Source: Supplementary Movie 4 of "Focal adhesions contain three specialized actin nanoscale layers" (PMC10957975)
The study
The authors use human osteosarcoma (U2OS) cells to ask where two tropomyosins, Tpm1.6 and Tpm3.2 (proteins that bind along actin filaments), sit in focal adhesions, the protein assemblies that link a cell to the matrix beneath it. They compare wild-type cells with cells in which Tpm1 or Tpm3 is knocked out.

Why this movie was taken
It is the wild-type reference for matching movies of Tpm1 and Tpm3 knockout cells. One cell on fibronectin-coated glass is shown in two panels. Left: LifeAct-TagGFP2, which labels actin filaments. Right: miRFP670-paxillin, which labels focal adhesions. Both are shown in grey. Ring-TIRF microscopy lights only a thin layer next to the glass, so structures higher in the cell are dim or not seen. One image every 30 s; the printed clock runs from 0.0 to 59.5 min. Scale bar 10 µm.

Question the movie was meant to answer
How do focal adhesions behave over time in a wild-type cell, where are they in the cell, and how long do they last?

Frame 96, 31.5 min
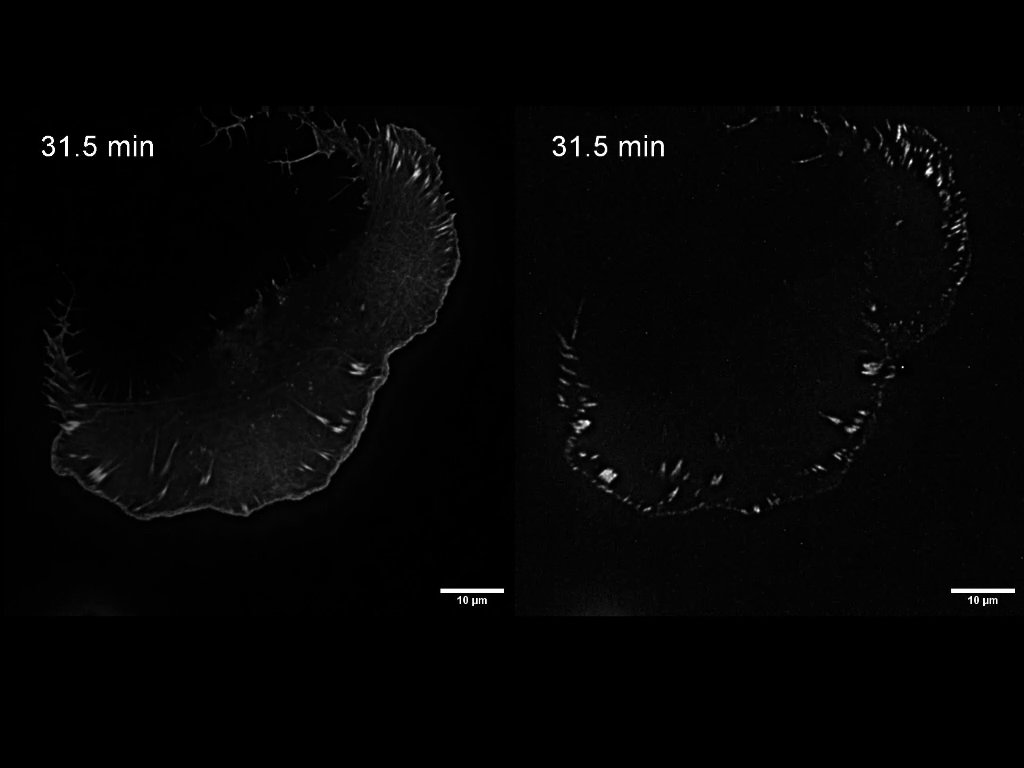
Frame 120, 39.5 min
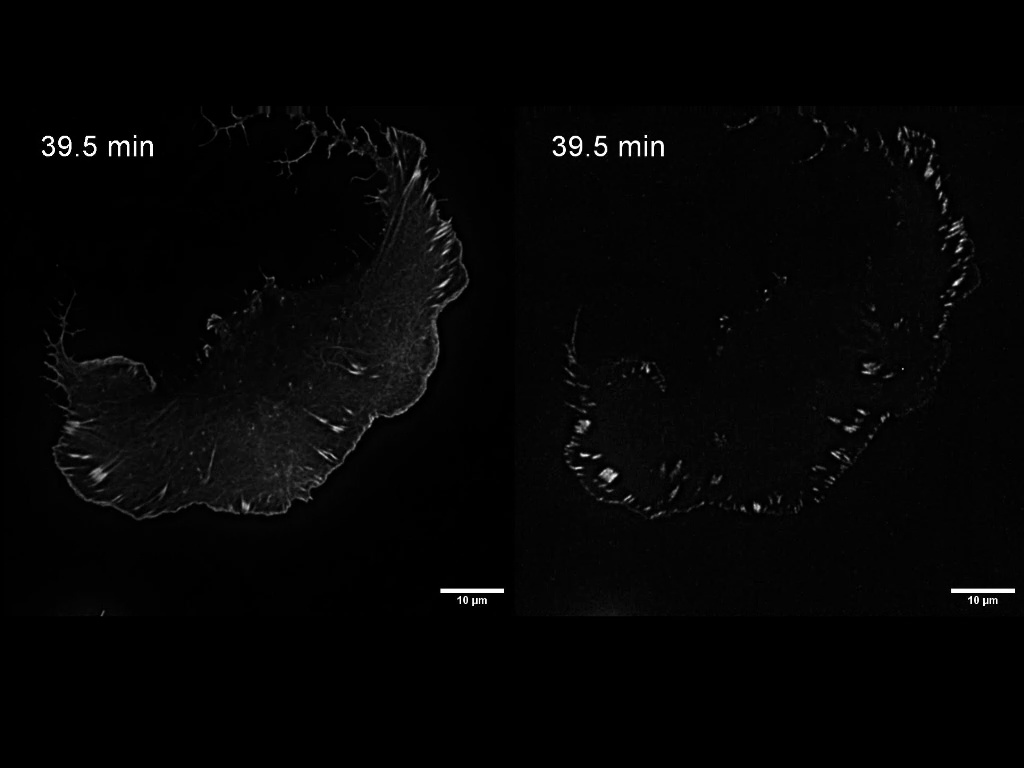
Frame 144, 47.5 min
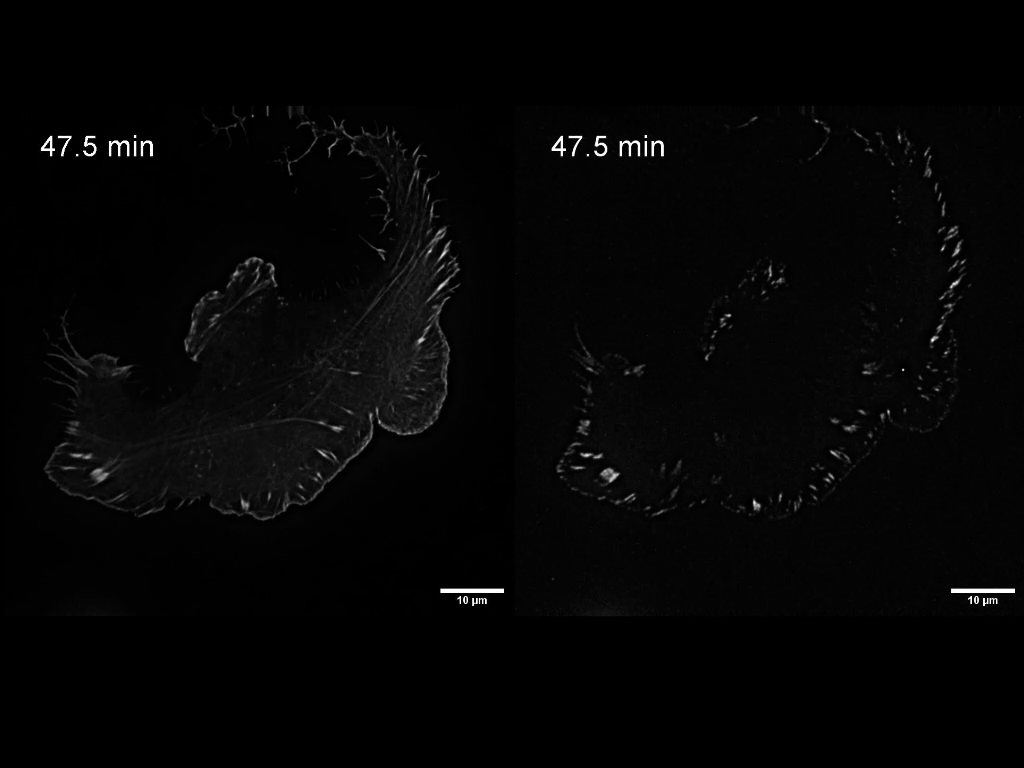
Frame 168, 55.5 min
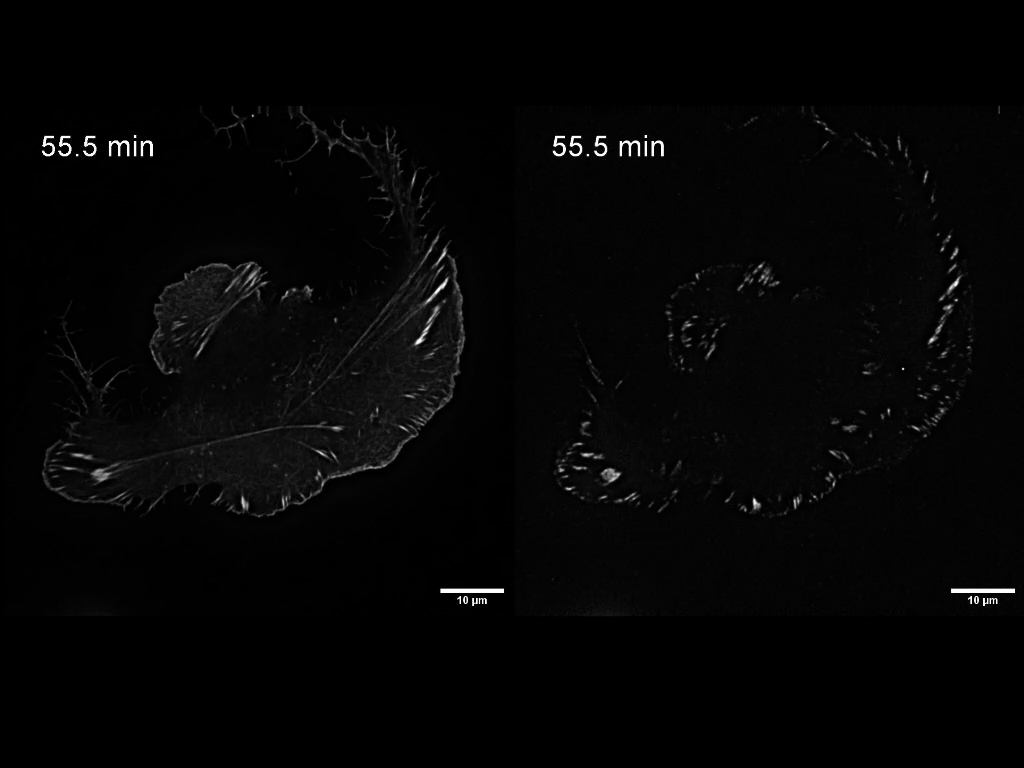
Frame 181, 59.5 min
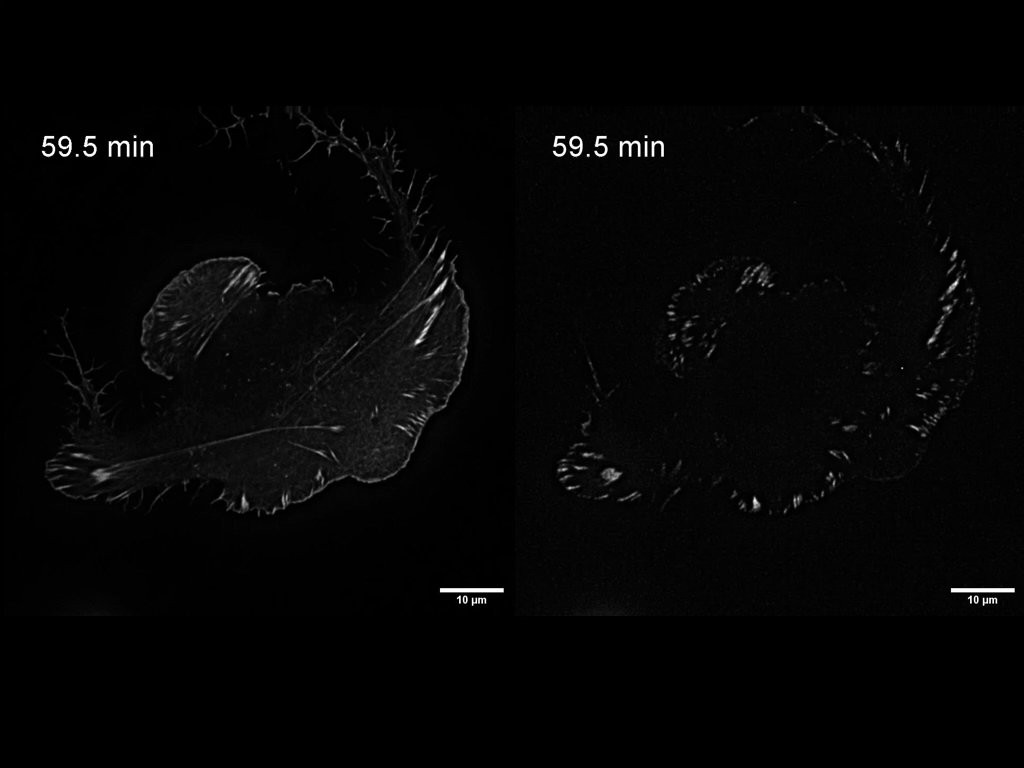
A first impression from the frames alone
Closure of a deep cleft between two lobes of the same cell leaves a persistent internal actin remnant. Seen: two fronts of the cell face each other across a narrow, deep cleft at 47.5-49.5 min. At 51 min a small LifeAct-rich loop sits at the inner end of the cleft, and by 53 min the outer rim is continuous. A compact actin structure then stays near the former inner end until 59.5 min, behind the new smooth rim and unlike the radial bundles around it. Established: membrane closure can trap fluid or membrane (macropinocytosis, self-contact and self-fusion), and actin assembles at such sites. Inference: the lobes may have met and sealed or fused, leaving a membrane pocket, tube or self-contact with its own actin, rather than the notch simply filling from its base. The notes record only that the notch fills.

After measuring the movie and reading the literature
A cell's cleft bridges shut, leaving a dark spot
In one event in one cell, two lobes touched partway along the cleft between them, the bright actin line where they met vanished within 30 seconds, and a tiny dark spot stayed between two older adhesions at the former base; membrane fusion would explain this but was not tested.

The deciding tests for fusion, a membrane label, trapped dye or imaging above the glass, do not exist for this movie, and there is one event in one cell. What follows separates what is seen from what is inferred.

A wild-type U2OS cell grows forward on both sides of two small focal adhesions, which sit at the edge from about 33-35 min. A deep cleft forms with these adhesions at its base. At 50.0 min the facing fronts touch about 1.5 µm outside the base, while the cleft is still dark both further in and further out. So it bridges; it does not fill from its base. By 51.0 min the two bright edges form one line, with a small dark triangle behind it. In the next image, 30 s later, mean actin along that line has fallen from 112 to the level of its surroundings, and the outer rim is smooth and moves forward without a notch.

The first reader's lasting actin remnant is the two adhesions: both hold paxillin and were present some 17 min before closure. Only a short bar closing the triangle is new, and it fades by 52.5 min. A dark spot between the adhesions does persist to the end of the movie. It is more one-sided than the halos of 9 of 9 comparison adhesions, which favours a real gap; but it is not as dark as the space outside the cell, one comparison halo is equally dark, and its area does not shrink. A pocket is therefore likely but unproven.

Self-contact followed by fusion is the simplest explanation, at about even odds. Against it, a weak line returns near the seam at 56-60 min, a brighter band lies 8-9 px to the right, and a fold-like patch appears beside the seam at 51.0 min; overlapping sheets or an unfused contact could give these. An earlier notch in this cell filled by a sweeping front, so 1 of 2 closures left a pocket. None of three other movies repeats it, and none was a proper test.

The searched text, Fig. 4 and supplement of the paper do not mention it. Self-fusion is known in zebrafish vessels, in a worm tube cell and, as those papers cite, in MDCK cells on pillars. What would be left as new is the setting: two lamellipodia of a mesenchymal cell on flat matrix, with older adhesions at the unfilled base. That the adhesions cause the pocket is untested. A membrane marker with fluid dextran at 2-5 s intervals would decide.

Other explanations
1. Filling from the base (0.03 for this cleft). Against: outer positions bridged first. But the earlier notch, 30-32 min, did fill by a front sweeping in, so it is an ordinary route in this cell.

2. Overlap of one lobe over the other (0.27). For: TIRF does not show an upper sheet; band 8-9 px right of the seam and fold-like patch at 51.0 min. Against: the band coincides with a small paxillin spot; the rim is single and smooth from 51.5 min.

3. Unfused self-contact that lost its cortical actin (0.2). For: membrane is unlabelled; weak line at 56-60 min. Against: no dark gap and no notch. Movie 5's persistent bright fronts do not decide this, because they may be two cells.

4. Dark spot is mainly a processing halo (0.4 for the spot alone). For: its absolute darkness is matched by 1 of 9 comparison halos, edge adhesions have deeper halo ratios, and its area does not shrink. Against: more one-sided than all 9 comparison adhesions, and located where the open cleft was.

5. New lasting actin on trapped membrane (0.03). Against: the bodies hold paxillin and predate closure.

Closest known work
Nearest paper opened: PMC4401649, Lenard 2015. Zebrafish endothelial cells touch themselves around a vessel lumen and self-fuse in a zipper-like way. Same: one cell meets itself and the contact is removed. Differs: in vivo, vessel lumen, junction marker. It also describes Sumida and Yamada 2013 (listed as PMC3839738, not opened): MDCK cells wrapped round micropillars eliminate self-contacts by fusion, the closest kind in culture.
PMC5931541 (opened): AFF-1 auto-fusion of a worm tube cell; says auto-fusion may be widely used and that vertebrate fusogens were not identified.
PMC8185649 (opened): WAVE complex at saddle-shaped edges and in sealing transcellular holes; relevant only if the spot is a hole.
PMC10959525 and PMC5490010 (abstracts only): endothelial transcellular tunnels.
PMC3839758 could not be opened (a wrongly guessed id).
Left as new, if fusion is real: one example between two lamellipodia of a U2OS cell on flat fibronectin, with two older adhesions at the unfilled base. Ten title-and-abstract searches found no such case; that is a limited search.

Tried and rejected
Filling from the base: rejected for this cleft by the gap profile. New lasting actin remnant: rejected, adhesions from about 33-35 min. Duplicate frames: removed. Drift: A and B stay within a few pixels. One saturated actin value near the contact at 50.0 min was not used. Paxillin background as a test for missing cytoplasm: too dim. Darkness alone as proof of a hole: rejected, since 1 of 9 comparison halos is as dark and edge halos are deeper in ratio. Shrinking area as proof of healing: rejected, area does not shrink. My earlier statement that later averages show no seam line: withdrawn for 56-60 min, where a weak line appears. Movie 5 as an unfused self-contact control: rejected, cell identity unknown.

